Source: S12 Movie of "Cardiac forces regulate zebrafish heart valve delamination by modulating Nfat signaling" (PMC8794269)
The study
The authors ask how the superior valve between atrium and ventricle takes shape in zebrafish embryos, and what mechanical forces from heartbeat and blood flow do in it. They compare normal embryos with mutants, including embryos lacking klf2a and klf2b, two transcription factor genes involved in the response of the heart lining to cardiac forces.

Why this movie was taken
It is the klf2+/+ (wild-type control) example in a test of valve function, paired with a klf2-/- movie. A living embryo at 98 hours postfertilization, mounted in agarose, is filmed in brightfield through a 20x objective at 500 frames per second (2 ms per frame). There is no fluorescent marker; moving red blood cells show the flow. Single panel. Top left: clock in ms, 0 to 306. Top right: the authors' flow score at the atrioventricular canal (0, no flow; +, from canal/atrium to ventricle; in this series -, from ventricle to canal/atrium). The paper generally places the ventricle toward the left and the atrium toward the right, but neither is labelled here. No scale bar.

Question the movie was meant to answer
When, and in which direction, does blood move between the chambers during the heartbeat of a control embryo?

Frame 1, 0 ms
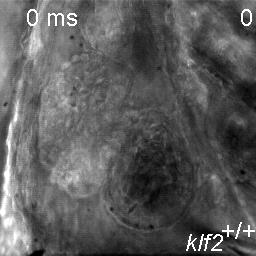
This is the two-chambered heart of a living 98-hour zebrafish embryo. Judging by the paper's usual orientation and wall shape, the thin-walled, rounded sac packed with dark blood is probably the atrium, and the paler, more textured tissue beside it the ventricle. They meet at the atrioventricular canal, where endocardial cells, the heart's inner lining, build the valve leaflets. Normally the atrium contracts first and pushes blood through the open valve into the relaxed ventricle. The ventricle then contracts, pressure closes the leaflets, and blood leaves through the outflow tract. Klf2a and Klf2b help the endocardium respond to forces from beating and flow, so this wild-type embryo shows what a valve built with both genes can do: let blood forward and, if competent, prevent its return. Unlabelled red blood cells are the flow tracers.

At 0 ms the canal carries no blood in either direction by the authors' score. The presumed atrium is broad and smoothly rounded, with dense blood inside, which suggests it is well filled; the presumed ventricle looks paler and so probably holds less blood. That would fit a pause before atrial contraction, but one frame cannot show whether either wall is moving, and the leaflets cannot be resolved clearly enough to call the valve open or shut.

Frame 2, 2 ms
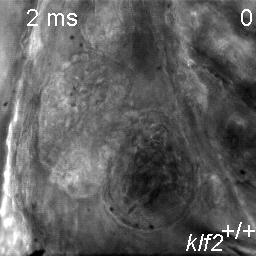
The heart shows no visible contraction over these 2 ms, and the authors still score no flow through the atrioventricular canal. The presumed atrium keeps its dense pool of blood. Its ventricle-facing side and the blood beside it creep toward the ventricle by only about 0.5% of the chamber's width, too little for the eye but shared by wall and blood. Surrounding tissue stays fixed, so this is not movement of the whole embryo. The small dark spots along the far wall also stay fixed, but if they are pigment in overlying tissue they say nothing about the muscle.

Such a slow outward creep fits an atrium still taking in its last blood, although slight displacement of the canal would look similar. One step is too short to decide. A zebrafish heartbeat at this age typically lasts a few hundred milliseconds and heart muscle cells shorten over tens of milliseconds. Zero flow also does not show that the leaflets are sealed: an open canal carries no blood when the pressures on its two sides are nearly equal.

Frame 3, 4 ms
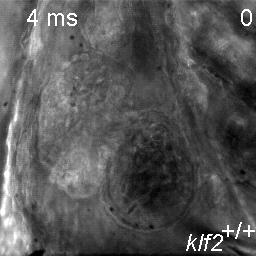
The atrium is probably still topping up, while the ventricle shows no sign of contracting or filling, and the authors again score no flow through the canal. The atrium's ventricle-facing side has now crept about 1% of the chamber's width toward the ventricle since 0 ms, at the same slow pace in both 2 ms steps. The upper wall and the side away from the ventricle have hardly moved, so the chamber is widening slightly rather than sliding as a whole. The presumed ventricle's outer wall and the granular texture beneath it keep their pattern from 2 to 4 ms, so its muscle is not shortening fast enough to see.

Blood beside the moving wall drifts with it by a similar small amount, with no faster stream toward the ventricle, which agrees with the zero score. Venous inflow is the likely source of the filling, though the inflow itself is not resolved here. Pressures in the two chambers may be close to balanced across the canal, or closed leaflets may be holding back a small difference.

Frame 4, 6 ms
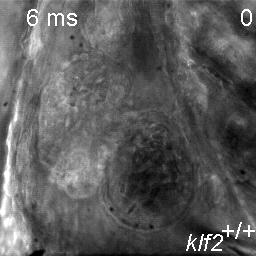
The atrium goes on widening slowly toward the ventricle, with no sign yet of contraction, and the authors still score no flow through the canal. Its ventricle-facing side has advanced by about 2% of the chamber's width since 0 ms, while its upper and far walls have barely moved. The blood deep in the chamber drifts too, and in a shared direction: by the same small steps it moves toward the ventricle and the upper, canal-side part of the atrium. That fits venous blood still entering a relaxed chamber and spreading through it, although a slight pull on the canal by the ventricle would look similar.

A short dark rod just inside the lower atrial wall shifts slightly the same way, while the fixed spots nearby stay put. It is therefore more likely a red cell seen edge-on, carried slowly with the chamber, than pigment in the overlying tissue. The atrium thus seems to be finishing its filling in these 6 ms rather than resting, with nothing yet crossing into the ventricle by the authors' score.

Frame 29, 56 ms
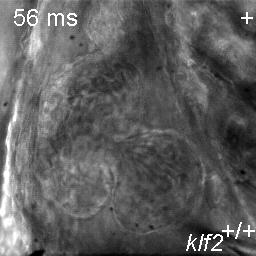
The atrium is now emptying into the ventricle. The authors' score turned to forward flow (+) at 22 ms and has stayed there. The atrium went on widening toward the ventricle until about 36 ms, so forward flow began before its canal-side wall turned back. The upper atrial wall had begun to press inward by roughly 24–30 ms, which suggests that contraction starts there and pushes blood toward the canal, with the canal side shortening later.

From about 40 ms the transfer is obvious: the dense atrial pool thins, dark red cells fill the upper ventricle and the lower lobe expands, as expected of relaxed muscle taking in blood. This redistribution supports the earlier chamber assignment. By 56 ms red cells in the atrium form streaks converging on the canal. Beyond it the stream divides, part toward the upper ventricle and part toward the lower lobe, so the valve is letting blood through although its leaflets remain unclear.

The atrial side away from the ventricle bulges as the rest draws inward, so the chamber is also being displaced, perhaps by the swelling ventricle. The dark rod has gone, again favouring a red cell.

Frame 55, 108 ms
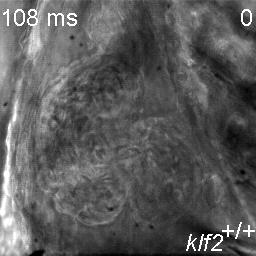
The atrium has emptied, the ventricle is full and blood is pausing before ejection. Forward flow lasted until 80 ms by the authors' score, which has read zero since 82 ms. The ventricle's lower lobe reached full size at about 72 ms and has held it since, after its wall passed over a pigment spot that stayed still, so relaxed muscle stretched as it took in blood. Red cells darken both lobe and upper ventricle, and from about 72 ms they have hardly moved.

The atrium was smallest near 80 ms, with its upper, lower and ventricle-facing walls drawn inward, which strengthens the case for contraction over simple displacement. Its upper wall is now swinging back outward, probably an early sign of relaxation.

Flow probably stopped because the falling push from the atrium met rising pressure in the filled ventricle. A narrow spindle-shaped structure that has appeared at the canal since about 92 ms could be leaflets coming together or the squeezed canal wall. Blood now sits on the ventricular side, so the valve's test against backflow is probably about to begin.

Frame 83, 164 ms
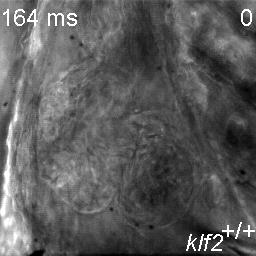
The ventricle is in the middle of ejecting while the atrium refills. Blood in the upper ventricle began to move abruptly at about 110 ms, ending the pause. Since then red cells have streamed away from the lower lobe toward the chamber's upper end, probably the outflow side, and most of those that packed it at 108 ms are gone. Pale tissue bulges inward along its outer side, probably muscle thickened by shortening. The lower lobe held its size until about 130 ms and has since withdrawn from the pigment spot it covered when full. From 158 to 164 ms it is still withdrawing and cells are still streaming, so contraction is not yet over.

Meanwhile the atrium has rounded out, its lower wall has reached two pigment spots that lay outside it, and its dark blood pool has partly returned. It normally refills from the veins as its muscle relaxes. Backflow through the canal is an unlikely source, because the authors score zero flow in every frame of this interval. Sharp creases at the canal hold their place from 158 to 164 ms and may be closed leaflets or folded wall.

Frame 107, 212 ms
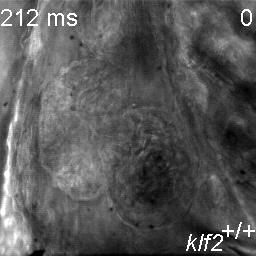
The ventricle has squeezed down further and the atrium has kept filling. The ventricle's lower lobe is smaller and paler, and its edge has drawn back to uncover another pigment spot, as expected of shortening muscle expelling blood. Red cells went on streaming toward the upper end until about 205 ms, then slowed. The upper outer wall began drifting outward at about 190 ms, so part of the lobe's late withdrawal may be a small shift of the whole chamber rather than squeezing. The atrium has spread toward the ventricle, its wall passing a spot that lay outside it, and the blood within is denser.

Venous return probably fills the relaxed atrium. The shrinking ventricle may help by making room beside it, or by pulling on the canal, inside the shared pericardial cavity.

From 206 to 212 ms both outlines are nearly steady and an oblique crease persists at the canal's atrial side, possibly closed leaflets or folded wall. That fits the end of ejection or early relaxation. The authors score zero flow in every frame since 164 ms, so they detected no backflow while the ventricle finished emptying.

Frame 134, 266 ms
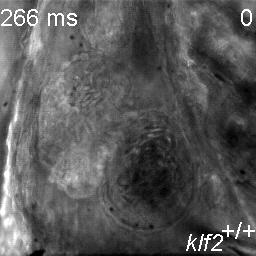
The atrium has gone on filling while the ventricle appears to have stopped ejecting and begun to relax. The atrium now reaches further toward the ventricle, enclosing a pigment spot that lay at or just outside its edge at 212 ms, and its dense blood pool is larger. Its advance was slow at first and quickened from about 240 ms, although the ventricle's lower lobe hardly changed. The atrium is therefore still gaining blood without the ventricle visibly shrinking, which favours venous return over a pull from ejection.

The ventricle's upper end has moved outward. This may be early muscle relaxation or the whole chamber shifting. Its interior stays as pale as before, so no new blood can be seen entering. Short parallel streaks there now hold almost still and could be leftover red cells or ridges of muscle.

The authors score zero flow in every frame of this interval. From 260 to 266 ms sharp lines stay at the canal's atrial side, possibly closed leaflets or folded wall. A relaxing ventricle is a likely moment for pressures to equalise, so blood may sit still without a tight seal.

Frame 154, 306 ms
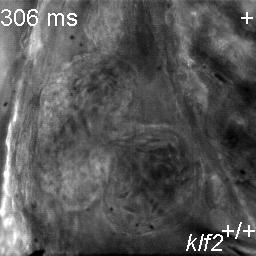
The atrium is contracting again and driving blood into the relaxed ventricle. Forward flow (+) is scored from 286 ms. As in the first beat, the upper atrial wall starts inward at about the time flow begins, and the canal-side wall keeps advancing for a few milliseconds before turning back. By 306 ms the upper wall has drawn inward and flattened and the dense atrial pool has thinned. Dark red cells have appeared in the upper ventricle and spread into its middle, while the lower lobe has expanded past its 266 ms edge. The atrium also bulges slightly on its far side, so the whole chamber is being displaced as it squeezes.

Lines near the canal's atrial side persist in altered form while blood is crossing, so they are more likely folded wall or aligned red cells than closed leaflets.

The heart has now repeated its cycle: this frame matches the first beat at about 46–48 ms, giving a period of about 260 ms, or roughly 230 beats per minute. Blood crosses only around atrial contraction and only forward. The authors score no reverse flow in any frame, including the whole of ventricular emptying, which fits a competent valve.

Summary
The heart moves blood by alternating the contractions of two chambers, about every 260 ms (roughly 230 beats per minute). From 0 to about 20 ms the atrium is not resting: its ventricle-facing side still creeps toward the ventricle, probably as venous blood tops it up. Forward flow starts at 22 ms, about when the upper atrial wall begins to press inward, and the canal-side wall follows from about 36–40 ms. Blood then darkens the ventricle and stretches its lower lobe, which is full by about 72 ms. Flow stops at 82 ms.

After a pause, the ventricle ejects from about 110 ms. Red cells stream away from the lower lobe toward the upper end, probably the outflow side, until about 205 ms, and the lobe withdraws until about 215 ms. The upper outer wall drifts outward from about 190 ms, so only the last part of that withdrawal may be displacement. The atrium refills throughout and goes on filling after ejection ends, probably from the veins. Forward flow returns at 286 ms. The leaflets themselves were never clearly resolved.

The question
Answered by the authors' score, which is legible in every frame. Blood moves from atrium to ventricle (+) from 22 to 80 ms and again from 286 ms to the movie's end at 306 ms. The score is zero at 0–20 ms and 82–284 ms, which includes late atrial filling, the pause, all of ventricular ejection and relaxation. Forward flow thus occupies about 60 ms of a 260 ms beat, under a quarter.

No frame is scored −. The scale can register backflow: in the paired klf2-/- movie it reads − from about 130 to 204 ms. A competent control valve fits this, though very slow or out-of-plane leakage could escape a visual score, and one embryo cannot describe all controls.

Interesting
1. Blood rests in the ventricle before ejection: red cells there hardly move from about 72 to 108 ms, then set off abruptly. These cells arrive with filling and later stream away, so fixed muscle ridges are an unlikely explanation. Electrical excitation is known to reach the zebrafish ventricle after a delay (PMC8771564), and pressure may also build behind a closed valve. Confidence is moderate to high for the pause, low for its cause. Simultaneous calcium imaging and pressure measurement would separate these.

2. The ventricle may fill almost entirely by atrial contraction. Its upper wall moves outward from about 190 ms, yet its interior does not darken and flow stays zero until 286 ms. Relaxation may generate little suction, or the wall motion may be mere displacement. Confidence is moderate. Pausing the atrium optogenetically while measuring ventricular volume would test it.

3. The chambers may move each other. The atrium enlarges as the ventricle ejects, and its far side bulges when it contracts. However, the atrium also fills between about 220 and 280 ms, when the ventricle's lower lobe is nearly still, so venous return must be considered alongside any help from a shared pericardial cavity. Confidence is low. Briefly arresting the ventricle and measuring atrial filling in 3D would test this.

